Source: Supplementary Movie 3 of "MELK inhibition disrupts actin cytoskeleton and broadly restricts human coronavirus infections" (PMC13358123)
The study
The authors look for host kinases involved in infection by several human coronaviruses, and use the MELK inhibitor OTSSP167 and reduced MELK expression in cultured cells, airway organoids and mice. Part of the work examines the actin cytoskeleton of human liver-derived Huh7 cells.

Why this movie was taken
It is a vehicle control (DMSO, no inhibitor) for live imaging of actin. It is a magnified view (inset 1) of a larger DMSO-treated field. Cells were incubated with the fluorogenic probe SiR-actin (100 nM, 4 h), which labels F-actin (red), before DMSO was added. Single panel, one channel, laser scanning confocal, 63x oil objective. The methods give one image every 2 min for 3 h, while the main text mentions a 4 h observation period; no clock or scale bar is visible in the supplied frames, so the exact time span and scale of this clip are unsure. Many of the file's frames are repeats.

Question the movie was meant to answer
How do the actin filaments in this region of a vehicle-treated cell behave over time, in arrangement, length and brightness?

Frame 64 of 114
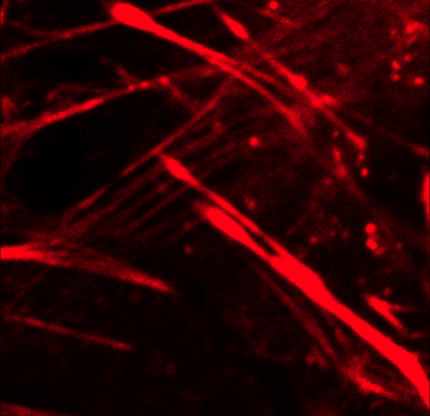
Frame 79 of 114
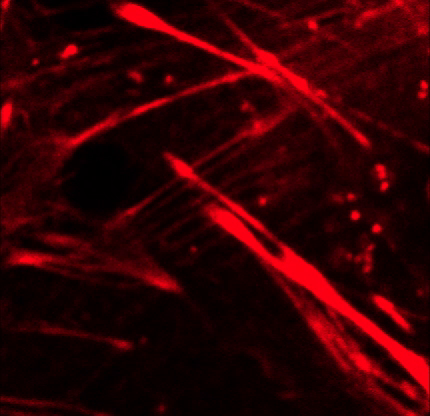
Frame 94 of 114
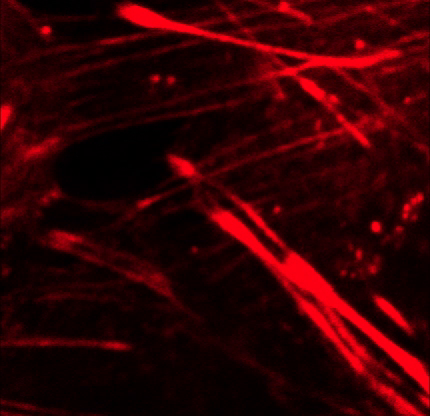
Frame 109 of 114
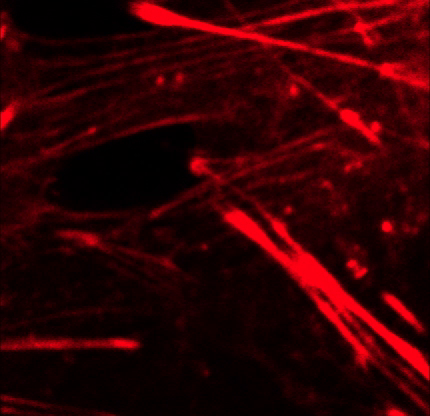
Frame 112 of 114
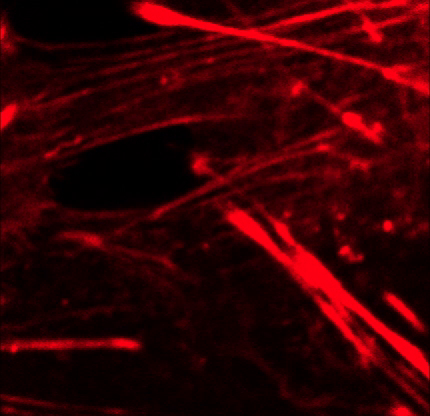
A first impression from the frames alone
Several fibre sets turn toward one common axis while the main bundle keeps its angle. Seen: the upper cable pivots about its club-shaped end by roughly 15 degrees. The fan turns in the opposite sense, from steep to shallow, so the two sets go from crossing widely to nearly parallel. The separate fibre across the border also pivots by about 15 degrees, and the opening in the cell-free gap elongates along nearly the same axis. The main bundle barely changes angle, so whole-field rotation is excluded. The notes describe these as a series of partner switches. Inference: one slow alignment of the field, as expected if stress in the layer becomes more one-directional, could underlie several of them. The outward-sliding node may then be partly geometric, as the crossing point of two lines closing like scissors, and need not reflect a junction being carried.

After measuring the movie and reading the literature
Some actin cables swing toward a shared direction
In one small region of untreated human liver-derived cells, three of eight measured actin structures clearly swing by about 10 to 30 degrees toward a roughly horizontal direction while the thickest bundle stays still, but the wider field does not line up and other fibres account for much of the small local gain in order.

The reader saw several actin structures turn toward one axis beside a still main bundle. The turning is real, but smaller, less shared and more local than described. Its cause could not be tested: there is no force, membrane, adhesion or depth information, and no second event.

The clip has 38 distinct images over 3 h, with no appreciable crop drift. Of eight measured structures, three clearly rotate toward horizontal as continuous objects. The near half of the upper cable pivots about its club from 24.5 to about 14 degrees over frames 58-112, having turned from 39 degrees since frame 31. The lower-left fibre holds 13 degrees, swings to zero in roughly 20 minutes about a fixed tip, then brightens. The fan's lead fibre turns the other way, -47 to -18, and the fan's mean goes from -39.5 to -21.7. A short dash turns weakly and late, the main bundle and an old stub do not turn, a wedge fibre moves away, and one strand could not be followed. This excludes field rotation and replacement alone.

The common axis is weaker. Cable and fan still cross at about 37 degrees. The gap shifts, rounds up and reopens at a shallower angle rather than simply elongating. Inset order rises from 0.32 to 0.46, under two combined errors; most of that rise remains when the three fibres are masked, and the strongest ridges show none. The full field gains nothing (0.25 to 0.23), with order falling in 10 of 16 blocks; inset 2 shows no sustained rise. In favour of a common cause, all three rotating sets move in frames 76-94.

The scissors idea is partly right. Straight lines place the crossing plausibly at frames 70-85, but cable rotation alone predicts too little movement. At frames 88-97 the cable bends at the node into another branch while its old distal part is left behind. That looks like a partner change; physical coupling is inferred from a single plane.

The best account is local remodelling of stress fibres around a gap that closes and reopens. The paper's Fig. 4d,e show stills, length and intensity, and the passages read do not mention orientation. Alignment of stress fibres with fusing contractile bundles and loss of untensed parts are known (PMC4714978; PMC7877910), as is live order measurement with SiR-actin (PMC9061773). What remains is one unrepeated, descriptive example. Imaging myosin, adhesions and membrane, with ablation at the node, would test coupling.

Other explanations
1. One slow alignment of the layer from stress becoming one-directional (about 10-15%). For: 3 of 8 structures and the gap end closer to horizontal, partly in the same episode, and inset S rises. Against: full field gains no order, 10 of 16 blocks lose it, the stoutest bundle and the stub do not turn, one fibre moves away. No stress was measured.

2. Replacement only, no fibre rotates (under 5% as a full account). Against: continuous lines for cable, lower-left fibre and lead fan fibre. For, as a part: distal cable half exchanged, arches new in view.

3. Drift, field rotation or repeated frames (under 3%). Against: main bundle constant to about 1 degree, crop fixed to about 1 px, repeats removed.

4. Fibres of overlapping cells or different heights that cross only in projection (about 25% for the crossing itself; compatible with the best explanation). For: single plane, no membrane marker, no clear kink before frame 85. Against: bend at the node at frames 88-97.

5. Probe or light effect (SiR-actin is jasplakinolide-derived, established knowledge): no control here, cannot be excluded, does not predict the rotation.

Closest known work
Nearest, opened at passages: PMC4714978 (Tojkander 2015). Same: fusing contractile bundles with alignment of adhesions and stress fibres; untensed or perpendicular fibres, and parts reaching beyond the contractile bundle, disassemble. Differs: U2OS migrating cells with traction data. What is left as new: one descriptive example of fibres pivoting in opposite senses beside a closing and reopening gap in Huh7 cells.
PMC7877910 (2021, opened at passages). Same: its summary says dorsal fibres parallel to transverse arcs begin to align with the fusing arc network. Differs: its main result is fibre assembly from the cortex.
PMC9061773 (2022, opened at passages). Same: SiR-actin live tracking of an orientational order parameter as fibres align. Differs: A549 cells under TGF-beta over up to 48 h, not named fibres.
PMC2845098 (abstract only): junctions linking stress fibres of adjacent endothelial cells; possible basis for coupling, untested here.
PMC12176649 (abstract only): actin nematodynamics and anisotropic tension in endothelial tubes; precedent for the stress rival.

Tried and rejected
- Whole-field alignment: not seen in full-field order.
- Whole-field rotation or drift: rejected.
- Pure replacement: rejected for three fibres.
- Upper head strand as a fibre turning away (claimed in my first draft): withdrawn, its peak jumps 16 degrees in one image.
- Cable far half as one object: rejected, its kymograph joins and splits.
- Rim tracing at frames 58, 64, 91, 94 and 97 jumped to other structures and is not used.
- Lead-fan values at frames 58-61 (4.0, 3.0) are peak-picking failures; values of -52 and -50, read from the kymograph, were used only for the mask in a check.
- Gap arch angle after frame 85 is not one object, not used.
- Automated limb positions at frames 79, 85 and 88 picked the other limb; frame 94 is ambiguous.

